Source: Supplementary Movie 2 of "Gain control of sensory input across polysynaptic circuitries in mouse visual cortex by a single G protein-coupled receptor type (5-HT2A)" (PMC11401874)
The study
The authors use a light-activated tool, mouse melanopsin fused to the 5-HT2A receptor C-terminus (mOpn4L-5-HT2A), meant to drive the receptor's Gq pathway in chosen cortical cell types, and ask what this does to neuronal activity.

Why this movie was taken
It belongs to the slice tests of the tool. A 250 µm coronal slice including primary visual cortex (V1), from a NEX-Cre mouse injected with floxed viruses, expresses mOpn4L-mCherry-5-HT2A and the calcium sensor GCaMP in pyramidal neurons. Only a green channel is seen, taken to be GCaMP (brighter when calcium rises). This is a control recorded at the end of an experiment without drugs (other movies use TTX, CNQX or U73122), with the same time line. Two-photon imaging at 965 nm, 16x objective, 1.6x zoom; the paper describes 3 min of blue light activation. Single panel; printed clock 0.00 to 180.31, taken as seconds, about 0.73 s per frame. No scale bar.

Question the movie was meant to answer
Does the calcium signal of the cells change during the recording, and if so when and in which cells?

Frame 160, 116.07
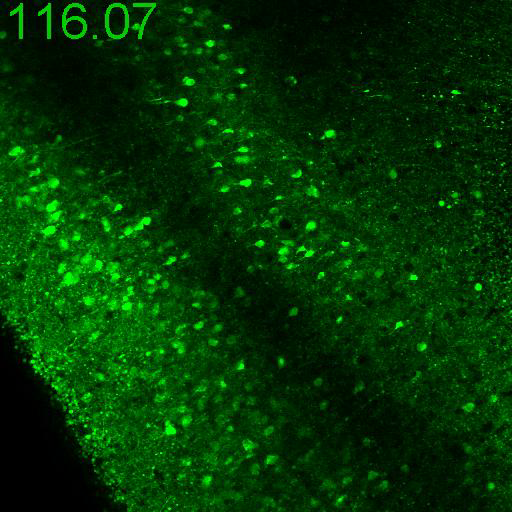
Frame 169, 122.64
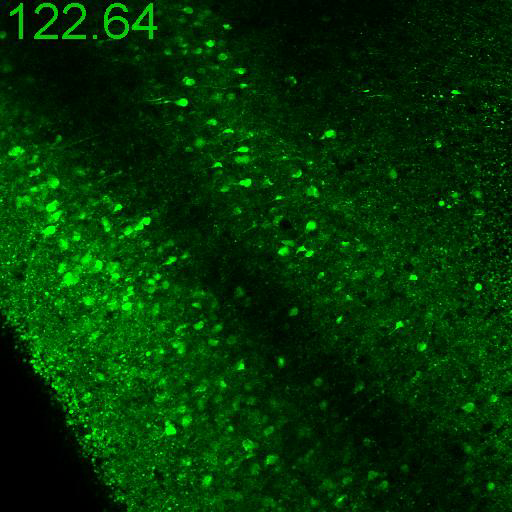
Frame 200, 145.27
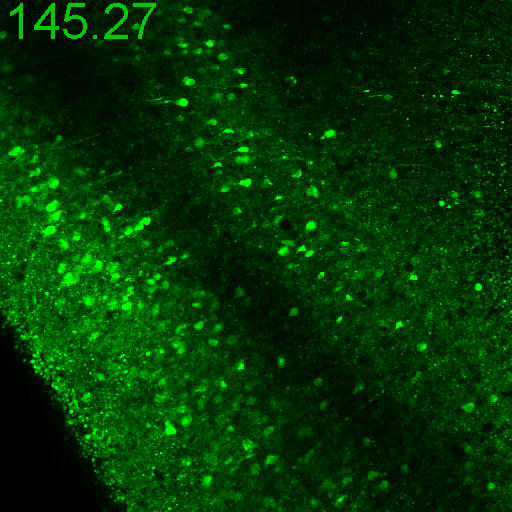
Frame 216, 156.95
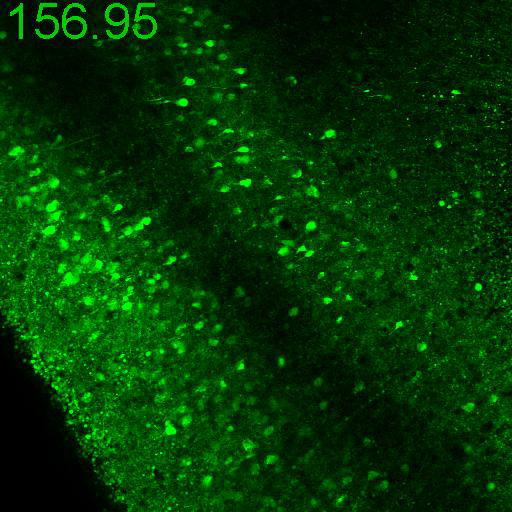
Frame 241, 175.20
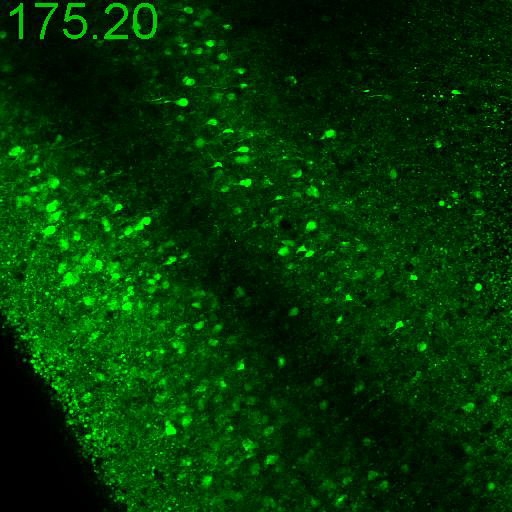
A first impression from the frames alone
One network burst switches a neuron into a fluctuating raised state for about 45 s. Frames: at 116.1 s this neuron jumps from near rest to more than twice its resting signal with about ten others. Most of those are near rest within 7 s, but this one keeps fluctuating until it falls by about 163 s. Inference: a volley acts as a switch and the cell then fires persistently, which would be a bistable, memory-like state. Established: 5-HT2A excitation of prefrontal layer 5 cells prolongs ongoing firing, so Gq drive could support it. The clear recovery argues against a dying cell.

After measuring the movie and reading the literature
Two neurons stay active after a network burst
In a mouse visual cortex slice, two of nine nerve cells that lit up together at 116 s stayed bright for most or all of the remaining minute, but cells enter such states more often without a burst and the paper already plots one such cell from this very movie.

No test that could show a receptor-driven memory switch is available: there is no voltage recording, no slice without the receptor, and no drug on this slice. What follows concerns two cells and one burst.

At 116.07 s about nine neurons in one part of the slice brightened together. Seven were dark again within seven to ten seconds; two were not. The named neuron, at (321,274), rose from about 65 to 150 grey levels in one frame and stayed near twice its resting signal, jumping from frame to frame about ten times more than at rest and more than nearly all equally bright cells. The image does not drift, the spot is not saturated and its shape is unchanged, so this is a real change in one cell.

The description needs three corrections. The cell does not recover by 163 s: it sags from about 149 s and still averages 47% above rest at the end. A second neuron, at (277,219), stepped up in the same frame and also stayed up, fluctuating much less. And the named neuron joined an earlier burst at about 10 s and was near rest seven seconds later.

Did the burst start the states? Probably. Of twelve strict one-frame lasting switches in the movie, two fall on this burst frame (p about 0.004, post hoc). But another frame also has two without any burst. Nor do bursts make lasting states likelier: lasting states followed 2 of 9, 0 of 16 and 1 of 13 burst participations, against 18 of 70 other events. Among quiet cells it is 2 of 15 against about 15 of 42. Similar states begin with no burst in Movie 1, and fluctuating cells appear under the PLC blocker in Movie 4 (9 of 416), while none of 464 appear with all three drugs. Under TTX and CNQX the raised episodes are mostly smooth waves, which suggests, but does not show, that the fluctuations are spikes.

The source paper already shows the state. Its 'spontaneously active' example in Extended Data Fig. 1a matches, in timing and shape, the cell at (188,149) of this same movie, and the authors class such cells as spontaneous. No passage I read links a burst to a state. Persistent firing after a brief drive is well known from patch recordings under other modulators, and 5-HT2A receptors give a related afterdepolarisation.

I conclude that one volley probably set the start of spontaneous-type sustained activity in two prone cells. Bistability and a role of the receptor are untested.

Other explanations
1. Intrinsic bistability enabled by Gq drive and flipped by the volley (reader's reading), about 12%. For: one-frame onset, long state, fluctuations not shared. Against: the target returned to rest after the 10 s burst; 0/16 and 1/13 after the other bursts; graded decline; 9/416 fluctuating cells under U73122 (the block may be incomplete, slices unpaired).
2. Chance alignment of spontaneous bout onsets with the burst, about 15%. For: bouts mostly start without bursts, and frame 96 also has two onsets. Against: p about 0.004, both cells in the burst region.
3. Continued local synaptic drive, about 11%. For: two nearby cells up together and both sag late. Against: frame-by-frame changes correlate at only 0.06.
4. Store release or calcium overload in a stressed cell, about 6%. For: no full recovery; spike-free waves of tens of seconds in Movie 3. Against: one-frame onset and large fluctuations.
5. Imaging artefact, about 1%: drift, saturation, compression and frozen frames checked.

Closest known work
Nearest: PMC11401874, the source (opened): a cell of the same kind, apparently from this movie, in Extended Data Fig. 1a; left as new is only that two cells began such a state in a burst frame.
PMC3681776 (opened, passages): norepinephrine-induced persistent firing in prefrontal pyramidal cells after a 1-2 s current pulse, lasting up to >10 min; discusses Gq/PLC-linked persistent firing. Same: brief drive outlasted by firing. Differs: patch, current pulse, other receptor and area.
PMC11630621 (opened, passages): muscarinic plateau potentials and seconds-long firing after spike trains in L2/3 cells. Differs in receptor, trigger and duration.
PMC4154465 (opened, passages): muscarinic slow afterdepolarisation; cites 5-HT2-evoked ones and a common PLC requirement.
PMC5778113 (opened, passages): 5-HT via 2A receptors gives calcium-dependent afterdepolarisations in mouse prefrontal callosal neurons; no minute-long state in the passages read.
PMC4098732 (opened, passages): 5-HT2A agonist turns firing under steady current into recurrent bursting in 7 of 14 cells; needs continuous current.
None opened shows a spontaneous slice burst starting a lasting state in a few participants.

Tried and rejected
Rejected as causes: drift, saturation, repeated frames, neuropil spill, a second overlapping cell. Rhythm: peak near 0.5 Hz holds only 0.35 of the power and is close to the sampling limit, so no period claimed. Shared fluctuations: within shifted controls. Bursts as better switches than ordinary events: came out against. Receptor or PLC dependence from Movies 3-5: not testable, different fields and slices. The a check detector includes drifts and partial recoveries, so I rely on the strict one of; that one also lists some cells twice (for example 188,149 and 167,52) and cannot test the 10 s burst.

